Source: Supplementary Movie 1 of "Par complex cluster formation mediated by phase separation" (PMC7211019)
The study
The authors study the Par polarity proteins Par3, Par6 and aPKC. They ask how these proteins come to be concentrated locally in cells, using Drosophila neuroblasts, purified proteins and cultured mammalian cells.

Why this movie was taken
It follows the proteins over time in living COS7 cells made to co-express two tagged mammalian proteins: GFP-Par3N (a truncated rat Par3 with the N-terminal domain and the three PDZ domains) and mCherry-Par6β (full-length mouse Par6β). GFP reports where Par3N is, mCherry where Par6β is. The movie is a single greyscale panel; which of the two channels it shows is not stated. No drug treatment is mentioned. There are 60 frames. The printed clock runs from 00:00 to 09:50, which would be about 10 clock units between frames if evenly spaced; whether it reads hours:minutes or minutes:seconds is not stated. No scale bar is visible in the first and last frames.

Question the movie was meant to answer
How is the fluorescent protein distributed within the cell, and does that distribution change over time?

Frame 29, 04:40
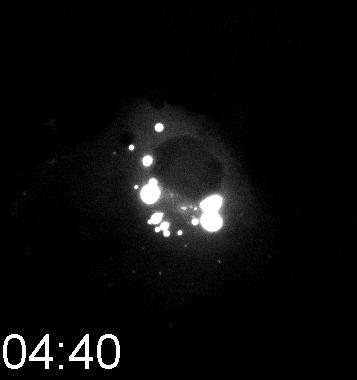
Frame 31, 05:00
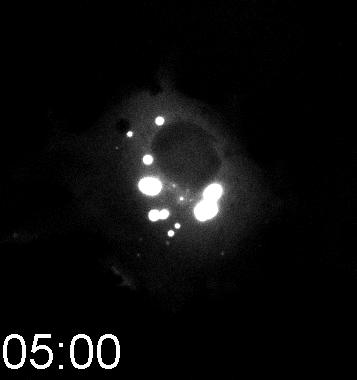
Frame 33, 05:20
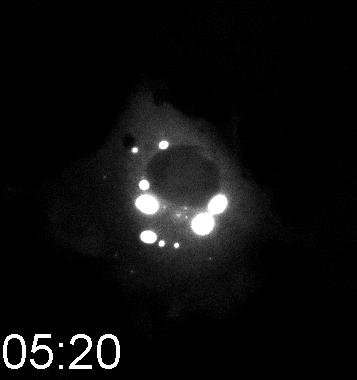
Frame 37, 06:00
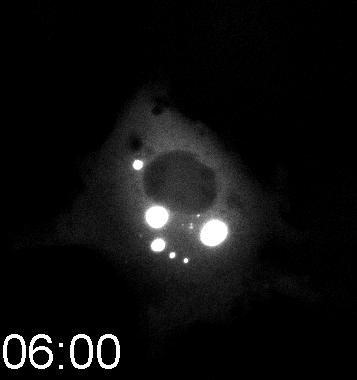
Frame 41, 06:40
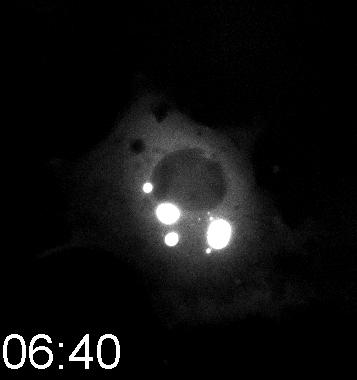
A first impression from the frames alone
A dilute pool brighter than the one that first nucleated produces almost no new droplets. Seen: puncta first appear (frames 5-9) from a faint haze. From about frame 29 the haze brightens and stays well above that level to the end, yet the body of the cytoplasm gains no new crop of puncta, even far from the large droplets. Established: a simple one-component condensate should hold its dilute pool near saturation, and higher supersaturation should nucleate again. Inference: the imaged protein is no longer limiting for condensation. The excess may lack its partner, be capped by an endogenous partner or phosphorylation, or be a form that cannot condense. This also means haze brightness alone cannot explain why the neighbouring cell lacks droplets. Cell thickening or changed illumination could produce part of the rise.

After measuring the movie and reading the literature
Brighter cytoplasm late, but few new droplets
In the one cell filmed, the fluorescent Par protein outside the droplets ends up about two to three times brighter than when droplets first appeared, yet few new droplets form and the old ones stop growing, which is most simply a mixture of two partners settling at a new balance; the cause was not tested.

This is one cell, and the tests that would settle mechanism (both proteins unsaturated, cell volume, protein state over time) cannot be run on the file. What follows separates what is seen from what is inferred.

Seen. The cytoplasm does brighten, and new droplets are rare afterwards. On the droplet-poor side of the nucleus, haze is 18 grey levels at frame 6, 21-34 up to frame 29, then steps to 50-69 by frames 33-37 and stays there. Three sectors agree, and the nucleus shows the same step. Puncta were still appearing near frame 13, when haze was already about 32, so the late excess is 1.5-3 fold depending on the reference. Spot detections in the cell body fall from 81 in 8 early frames to 36 in 32 late frames, about 19-fold per area. Pasting this cell's own early puncta into late frames recovered 251 of 301, or 110 of 150 for the dimmer half, so blindness is not the reason, though some dim spots would be missed. A few late spots exist, several at cell edges.

Against the reading: a cruder fixed-threshold count rises late, and the median over all far cytoplasm hardly changes because thin lamella dominates. Vacuoles bound glare only in frames 35-43. Thickness and focus stay open.

Where I differ from the first reader is supersaturation. One isolated droplet grew from 19 to 221 pixels early. Late, when haze is highest, two of three large droplets shrink 10-18% at every threshold and the third is flat, with a sign that depends on threshold. With reported exchange of about ten seconds and ten-minute frames, near-balance is the simplest inference; saturated droplets could still be getting denser.

An unclamped dilute pool is ordinary for two-partner condensates. The nearest paper I opened, PMC8289413, models it, and the authors' Fig. 3d implies supernatant Par3N rising from about 0.4 to 6 uM (my arithmetic).

The first reader's excess-partner idea is weakened, not excluded: Fig. 2c shows this cell's cytoplasm brighter in both channels at 420 minutes. End-point cells in Supp. Fig. 4 have darker cytoplasm, and its blot has a weak lower mCherry band; neither decides the matter. A falling ability to condense is the novel reading, about 8%.

The paper shows the rise in Fig. 2c but discusses only fusion in the passages read. What is left as new is one cell's time course, so interest is low.

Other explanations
(a) One partner in excess, the other exhausted (about 15% as the whole story). For: Par6beta alone is diffuse (Fig. 2a). Against: the same cell's cytoplasm brightens in both channels by 420 min (Fig. 2c); unknown scaling and bleed-through mean this does not exclude it.
(b) Protein converted or blocked over time (about 10%). For: droplet area falls late; a weaker lower mCherry band is visible in the Par3N + Par6beta WT lane of Supp. Fig. 4d, which may be a breakdown product or an ordinary tag/blot artefact. Against: Par3N lacks the aPKC site; no time-resolved blot; area also changes by fusion and shape.
(c) True supersaturation with a nucleation barrier or uptake by old droplets (about 8%). Against: old droplets do not clearly grow; the pool stays high for hours. Not excluded because droplet density is unseen.
(d) Optical: glare, gain, thickness, focus (about 7% as sole cause). Glare is limited by dark vacuoles; higher gain should enlarge thresholded droplets, but 2 of 3 shrank at every threshold. Thickness and focus were not testable.

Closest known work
PMC8289413 (opened by passage; Chattaraj 2021), nearest: simulations in which heterotypic condensates lose buffering and the free excess partner rises. Same: free protein rises with condensates present. Differs: not Par proteins, no live cell, no second-nucleation question. PMC7211019 (source, opened): same proteins, supernatant rises in vitro in Fig. 3d. PMC6555595 (opened by passage; Kono 2019): Par3 lacking its membrane region forms aggregates that coalesce into one sphere; no dilute-pool measurement in the passages read. Riback 2020 could not be opened and is known here only through PMC8289413. Left as new: a time course in one living cell in which the Par haze steps up while new spots stay rare.

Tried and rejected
Fixed-threshold spot count: climbs late to more than 200 at the lowest setting and, in far cytoplasm, to 40-56 at the middle one; taken alone it speaks against the claim, but it tracks noise and edges, so it was replaced by a noise-scaled count. Median of all far cytoplasm: changes little (about 8-12 both early and late) because dim lamella dominates; it does not show the rise. First ring measure: failed in many frames. Vacuole finder after f43: mixed vacuoles with cell-edge pits and overlapped droplets; several readings were 25-57, so glare near droplets late is not bounded by it. Second channel from RGB: channels identical. A first run of the paste-in control returned nothing and was rerun with a faster approximate noise map.

